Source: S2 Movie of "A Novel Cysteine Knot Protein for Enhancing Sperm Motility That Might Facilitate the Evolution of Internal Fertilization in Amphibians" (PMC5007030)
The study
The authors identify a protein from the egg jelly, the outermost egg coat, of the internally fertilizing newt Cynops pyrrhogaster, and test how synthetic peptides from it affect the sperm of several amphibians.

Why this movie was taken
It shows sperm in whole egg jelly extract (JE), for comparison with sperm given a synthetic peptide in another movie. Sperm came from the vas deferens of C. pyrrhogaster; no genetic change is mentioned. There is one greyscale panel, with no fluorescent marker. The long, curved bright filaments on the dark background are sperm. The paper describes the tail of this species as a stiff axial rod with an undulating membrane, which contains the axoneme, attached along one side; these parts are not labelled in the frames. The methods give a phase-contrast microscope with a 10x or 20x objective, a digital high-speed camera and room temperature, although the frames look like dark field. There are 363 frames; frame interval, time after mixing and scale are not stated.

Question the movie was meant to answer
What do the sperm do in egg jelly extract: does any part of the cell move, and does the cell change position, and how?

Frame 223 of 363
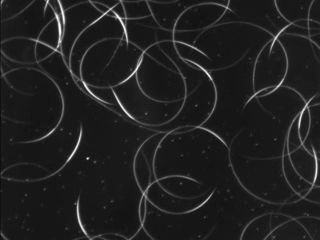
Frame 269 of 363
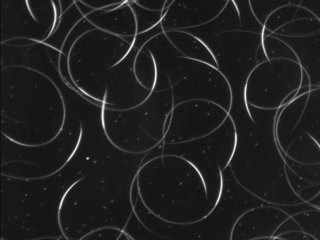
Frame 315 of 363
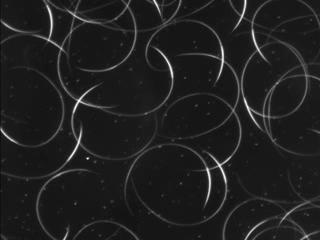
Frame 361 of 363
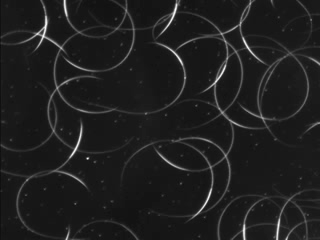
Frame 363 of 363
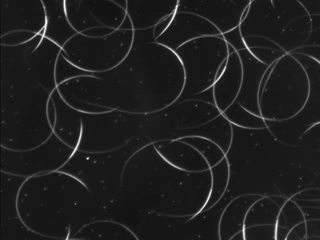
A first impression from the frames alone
The head tip acts as a hinge: it holds position but lets the head turn through more than a right angle. Seen: the left-centre tip changes place little while its head turns from oblique, through upright around frame 259, to nearly horizontal by about 342, and the far tail end draws forward. The right-hand head of the first field also swings widely behind a nearly fixed tip. Inference: a head glued along its length could not turn like this, so the hold is probably confined to the extreme tip and resists translation far more than rotation. In established newt biology the acrosome lies at the tip and egg jelly contains an acrosome-reaction inducer, so a reacted, sticky tip is possible. Non-specific sticking or drag of a tapered tip on glass is equally open. In jelly, such a pivot could let a curved sperm reorient before penetration.

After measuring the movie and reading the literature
Newt sperm pivot about their pinned head tips
In one field of newt sperm in egg-jelly extract, 4 of 10 measured heads stayed nearly fixed at the point while the rest of the head swung round, 2 of them past a right angle, but sperm given only the motility peptide also did this, so it looks like ordinary tethering.

What is not tested comes first. Acrosome state, glass coating, sperm without extract or peptide, and how often pinning occurs could not be tested here, so the cause of the hold is open.

Newt sperm are long curved cells driven by an undulating membrane along the tail, and the paper describes progressive motion on a circular path. The first reader saw heads swing about their own points. I placed tips by eye at nine frames, fitted an arc behind each, and asked which part of the head moves least.

In one field in extract, 4 of 10 hand-chosen heads pivot about a nearly fixed tip, and 2 of 10 pass a right angle. The named cell turns 118° while its tip moves 9 px and a point 38 px behind moves 73 px. In all four the tip is the least-moving point. Four neighbours measured the same way travel, with tips moving 42-78 px; one head is still and one is mixed. The first field's right-hand cell turns 61° about a tip that shifts 6.6 px. Drift is about 1 px, and frames before 208, when the stage moves, were excluded.

Several results limit this. The first-to-last rotation centre separates the groups (6-8 against 24-39 px from the tip) but also makes the mixed cell look pinned. Stepwise centres are 2.5-14.5 px from the tip in three pinned cells and up to 21 px in the fourth, overlapping two travelling cells. The hold is therefore near the tip, not proved to be at its extreme end, and pinned tips creep 6-11 px. Tip-to-junction length is steady for the two strongest cells, but scattered for one of the others.

The part of the interpretation that follows from geometry is supported for these cells: the front of the head resists translation more than turning. I favour tethering to the chamber, with thrust becoming rotation. Jelly is not required, since 2 of 3 heads examined in P3 peptide alone pivot by 44° and about 32°. That is thin evidence, and extract does expose the perforatorium at the head tip, so a contribution is not excluded. The thin, bent head end in S2 Fig suggests bending may pass for a hinge.

The motility figures do not separate pinned from circling cells. The nearest known result is mouse sperm spinning about an attachment at the head base; tethered human sperm also revolve. What remains new is only the position of the hold in a few newt sperm: real, familiar in kind and of modest interest.

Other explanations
1. Jelly-induced, acrosome-reacted sticky tip: about 0.1 as main cause. For: jelly extract exposes the perforatorium at the head tip (PMC4200841). Against: 2 heads pivot in P3 alone, and 4 of 10 heads travel freely in extract. Not tested: acrosome state; spontaneous loss in P3 is possible.
2. Drag of a tapered tip without adhesion: about 0.1. For: tip creep of 6-11 px and intermediate C5. Against: four similar-looking neighbours move their tips 42-78 px in the same time.
3. Ordinary free circling mistaken for a pivot: under 0.05 for C1 and C2, higher for C3, whose turn is small and stepwise centres reach 21 px.
4. Stage drift or tip-placement error: under 0.05. Drift about 1 px, immobile C4 3 px net, steady tip-to-junction length in C1 and C2. Placement is less secure for C3 and C6.
5. Tip caught on another filament or debris: possible for C3, which is crossed by others; no visible debris at C1's tip.

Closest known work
Nearest: PMC4354980 (passages opened). Mouse sperm loosely attached at the base of the head; many 'rotated around the attachment site'. Same: a surface-held head turning under its tail's drive. Differs: species and attachment at the head base.

PMC5680276 (passages opened): human sperm tethered by the head revolve around the tethering point. Same class; differs in species and deliberate tethering.

PMC4200841 (passages opened): Cynops acrosomal protease at the head tip; jelly extract exposes the perforatorium. Possible tip chemistry; no pivoting in the passages read.

PMC5007030 (source, opened): circular trajectories only.

What is left as new: only that in a few newt sperm the held region lies at or near the front end of a long head. Seven searches found nothing closer, but older urodele papers may lie outside this collection.

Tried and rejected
Automatic arc tracking let tips slide inward or jump at crossings; ridge extension also failed. Both were replaced by hand-placed tips with fitted arcs. The first-to-last rotation centre was rejected as sole evidence because it wrongly makes C5 look pinned; stepwise centres and the least-moving point were added. The arc fit of P2 was replaced by hand-placed points. The tip-to-junction check was unhelpful for C6. Pinning frequency was not compared between movies, because cells were chosen and durations differ. Speeds were not possible without scale or frame interval.

